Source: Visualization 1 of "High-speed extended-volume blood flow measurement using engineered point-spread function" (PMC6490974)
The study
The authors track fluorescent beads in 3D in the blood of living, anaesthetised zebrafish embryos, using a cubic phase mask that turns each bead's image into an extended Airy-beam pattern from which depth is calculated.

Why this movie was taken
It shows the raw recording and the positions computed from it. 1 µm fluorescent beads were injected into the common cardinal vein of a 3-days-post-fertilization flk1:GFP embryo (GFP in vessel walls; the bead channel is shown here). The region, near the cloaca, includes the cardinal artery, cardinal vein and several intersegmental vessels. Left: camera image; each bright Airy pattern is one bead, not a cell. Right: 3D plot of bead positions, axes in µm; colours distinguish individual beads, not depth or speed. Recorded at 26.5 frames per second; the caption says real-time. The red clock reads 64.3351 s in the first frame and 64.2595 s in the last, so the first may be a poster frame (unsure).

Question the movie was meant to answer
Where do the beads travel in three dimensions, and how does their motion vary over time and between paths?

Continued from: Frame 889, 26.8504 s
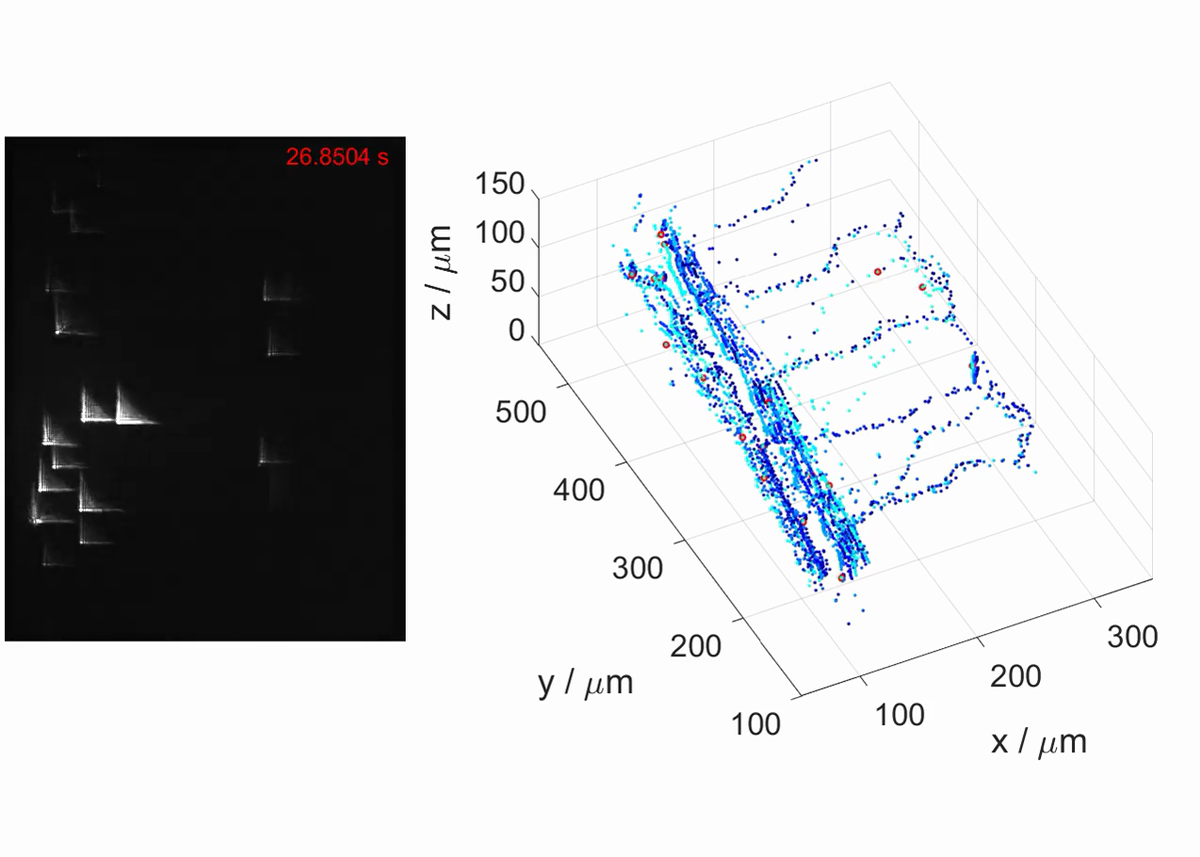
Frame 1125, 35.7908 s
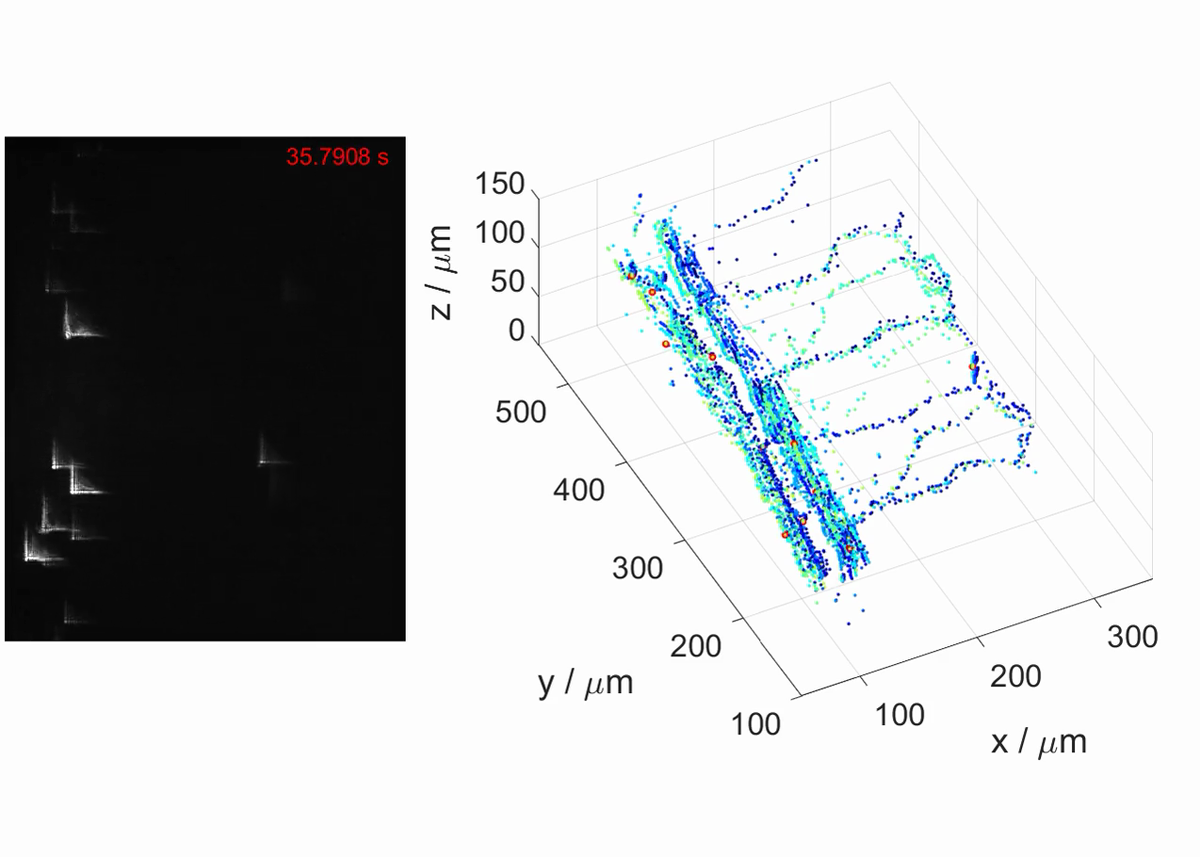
Blood is perfusing more intersegmental routes than the early tracks showed. The sparse points between established branches have filled into fairly continuous paths from the trunk to the dorsal vessel, so my last note's alternative of poorly localised beads is now less likely. These are probably separate vessels, perhaps left- and right-side partners of the same segments. Bead tracks also widen where one path meets the dorsal vessel, fitting more than one channel there.

At about 29.1–29.9 s a bead runs from the dorsal vessel inward along one of these new paths to its trunk end, so that path drains blood. Another bead crosses what is probably the inner of the two paired routes near 34.2–34.5 s, also inward, so flow there is brisk. In the dorsal vessel, by contrast, a bead barely moves for about 0.6 s near 28 s. Pressures from the arterial vessels on either side probably almost balance there, leaving blood briefly nearly stagnant.

Trunk traffic still fluctuates, arterial beads keep surging about twice a second, and several trunk beads and the dorsal bead remain in place. A faint, unplotted image near the dorsal vessel has been there since the recording began, perhaps another lodged bead too defocused to localise.

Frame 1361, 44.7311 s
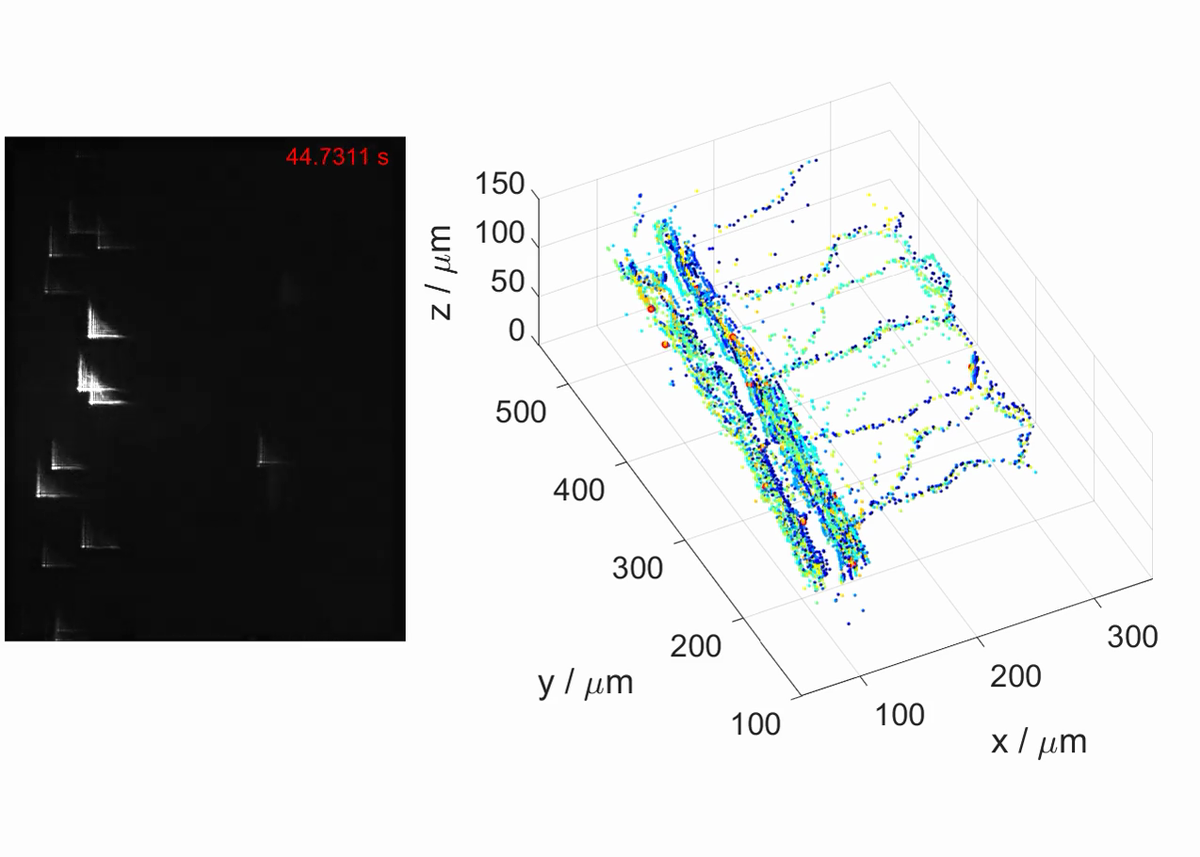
Blood runs in opposite directions in different side vessels, as expected where some intersegmental vessels are arterial and others venous. In the inner of the two paired routes, a bead enters from the dorsal end at 37.0 s and reaches the trunk end by about 37.6 s; a second makes the same passage by 38.8 s. This route therefore drains inward, at roughly 200 µm/s, and cannot share a trunk junction with its outward-flowing neighbour. In the middle route, beads pass outward at about 37.3 s and again at 38.5–38.8 s, confirming it as arterial.

One lodged bead is coming loose. It sits at the tailward end of the vein's ventral margin and had crept only about 10 µm in its first 38 s. It then slides some 35 µm headward by 44.73 s, reaching several micrometres per second. Its bond to the wall probably gave way, letting near-wall flow roll it along; a cell carrying it is also possible, though late acceleration fits release better.

Trunk traffic thins at 41.70 s and crowds again by 44.73 s. The dorsal bead and the other lodged trunk beads stay put.

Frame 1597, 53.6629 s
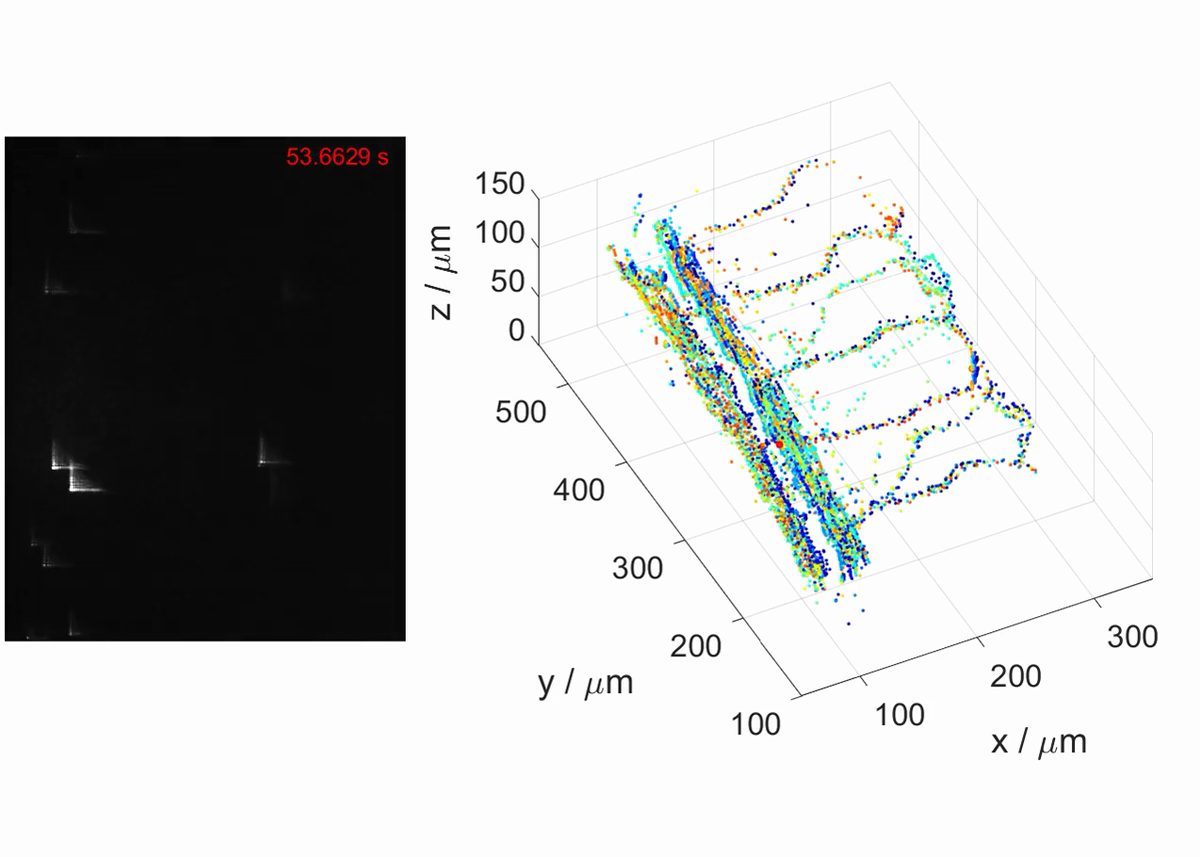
Blood is sending beads into several intersegmental vessels at once, after a stretch of heavy trunk traffic. The trunk is crowded from 44.73 to 49.27 s, and at 49.27 s about four mobile beads lie in different side routes. A denser batch of beads in the trunk would supply the branches this way without any change in resistance or vessel diameter. Near the tail two arterial vessels feed one vein: a bead from the middle route passes tailward along the dorsal vessel at 50.4–51.0 s, one from the tailmost route pauses there for about half a second, and both then drain inward along the route between them by 52.1 s.

The tailmost route carries successive beads outward near 48.6, 49.2 and 50.6 s, so similar positions there 1.4 s apart are different beads rather than a paused one.

The bead that had begun to slide along the vein wall is now released. It passes another lodged bead near 47 s and speeds up from about 10 to several tens of micrometres per second by 49–50 s, as expected when a bead leaves slow near-wall blood for faster flow. Arterial beads keep surging about twice a second. By 53.66 s few mobile beads remain, making the four lodged trunk beads and the dorsal bead stand out.

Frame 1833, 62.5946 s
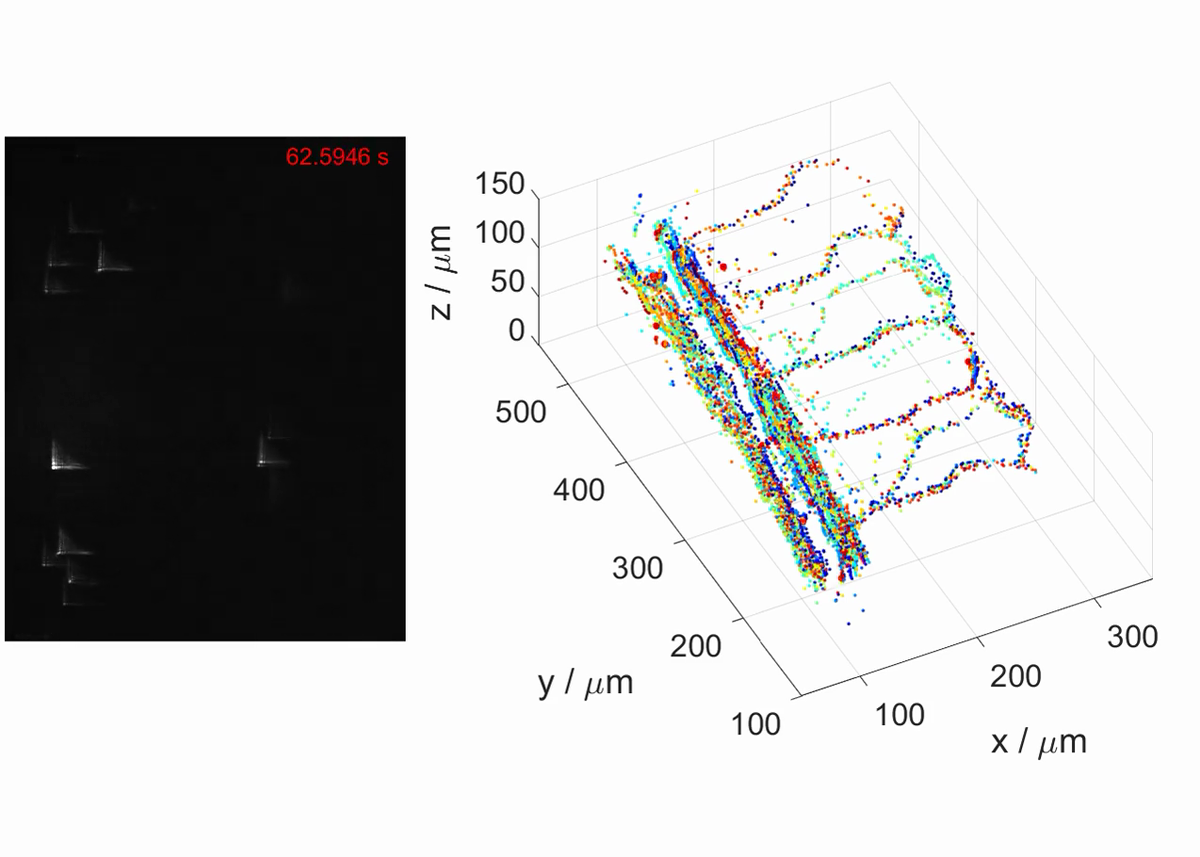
Blood keeps cycling through the side vessels, so the network remains open close to the recording's end. Beads leave by the headmost route and return through the venous link at 54.1–55.2 s and again at about 55.4–56.4 s. A bead moving outward along the middle route nears the dorsal vessel at 56.69 s. Another draining inward is partway along a venous route at 58.05 s. The tailmost route still carries beads outward, near 58.3 and 62 s. Every route keeps the direction it had earlier, so arterial or venous flow in each vessel is stable over this minute.

The lodged dorsal bead is apparently not blocking its vessel. Other beads come close to it, and fresh positions accumulate along the dorsal path. A 1 µm bead stuck to the wall of a vessel several micrometres wide should leave room for flow. At the end, though, a bead from the middle route halts just short of it, at about 62.5 s.

Many late tracks enter the artery's tailward half, along its branch-facing margin, so its sparser early sampling partly reflected chance arrivals. Four trunk beads remain clearly lodged.

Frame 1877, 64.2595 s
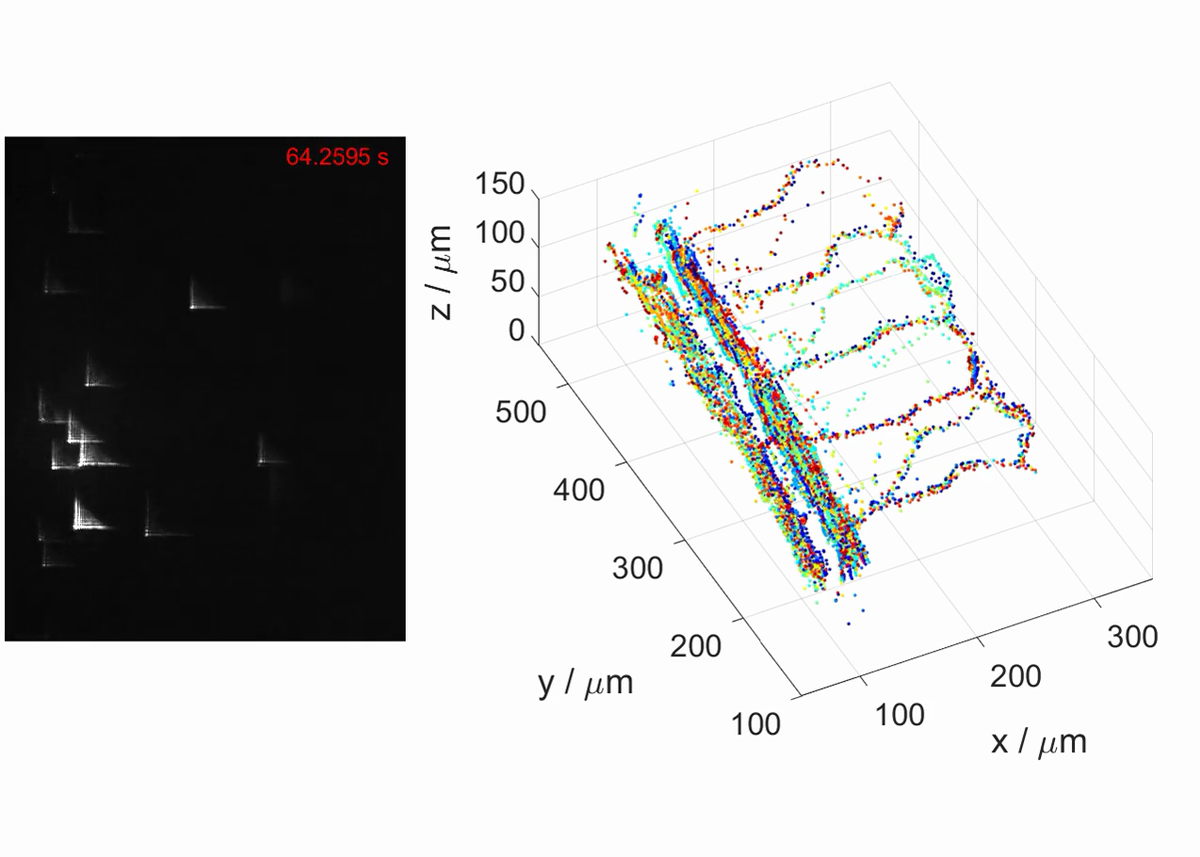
Blood in the two axial vessels runs in opposite directions, and closely spaced samples let single beads be followed. In the artery, beads move tailward, while one in the vein moves headward for about 1.7 s at very roughly 80 µm/s.

Arterial blood moves in pulses and in layers. One bead takes long steps near 62.95, 63.45 and 63.9 s and short ones between, so it surges about every half second, as earlier arterial beads did; the venous bead advances far more evenly. The arterial bead nearer the vein-facing margin starts ahead and is overtaken at about 63.5 s by one lying more centrally, as expected where wall drag slows marginal blood.

The venous link drains two beads in turn. The first goes out along the headmost route from about 63.0 s and is back near the trunk by 63.8 s. The second had come from the middle route and stalled in the dorsal vessel just short of the lodged bead for about 0.7 s. From 63.3 s it slips past and drains inward, nearing the trunk at 64.26 s. Opposing pressures or partial obstruction by the lodged bead could explain the stall. The lodged trunk beads and dorsal bead stay fixed as others pass.

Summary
The embryo's heart drives blood through a closed loop, and the beads report its local motion. Blood runs tailward in the artery and headward in the vein. Some leaves by arterial intersegmental vessels, passes along the dorsal vessel either way, and drains through venous ones, often within a second. In order from the head, the five main routes run outward, inward, outward, inward and outward, and keep these directions throughout (first loops by 1.4 s, last drainage at 64.26 s). Arterial beads surge about twice a second; venous beads do not visibly pulse. Trunk traffic fluctuated with chance arrivals, sparse near 20.9 s and crowded at 26.85 and 44.73–49.27 s. Several trunk beads and one dorsal bead stayed lodged, but one vein-wall bead crept, then came loose from about 38 s and was swept headward by 50 s. The opening rotating plot, at 64.3351 s, summarises the whole recording; it is not the starting state.

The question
The movie largely answers this. Where beads go is clear: two axial vessels with opposite flow, alternating arterial and venous side routes, and a dorsal link. Depth is less certain, because a stationary dorsal bead spreads over about 30 µm. Motion varies with time and path. Arterial bead speed oscillates at about 1.95 Hz (about 117 beats per minute) by roughly a third of its mean, in phase across the recording. This is slower than a published 186 at 3 days [PMC9251365], perhaps because of anaesthesia. The same measurement finds no such peak in the vein, though fewer beads were followed there. Side-vessel transits run at a few hundred µm/s, while trunk beads that could be followed mostly moved at 30–110 µm/s. Tracking at 0.15 s favours slow, near-wall beads, so this does not give mean trunk flow.

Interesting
1. Lodged beads do not visibly stop flow, and one detached: it crept about 10 µm in 38 s, then accelerated along the vein wall. Beads may adhere to endothelium or be held by macrophages or scavenger endothelial cells, which clear particles in the zebrafish caudal vein [PMC9665412]. I am confident of retention and release, unsure of cause. Image beads with macrophage and endothelial reporters, and vary bead coating.

2. Beads sometimes stall for about 0.5–0.7 s in the dorsal vessel between side vessels (near 28, 51 and 62.5–63.2 s), then drain. Arterial pressures from both sides may nearly cancel there; at the last site a lodged bead may also obstruct. The stalls are clear, the cause a guess. Track beads at full frame rate there, then block one feeding vessel by laser.

3. Two neighbouring intersegmental paths that look like a fork in some views carry opposite flow: the outer outward, the inner inward (37.0–38.8 s). They are therefore separate vessels, probably of opposite body sides, meeting dorsally. Separation is well supported, the sides less so. Map lumens by confocal imaging of flk1:GFP.

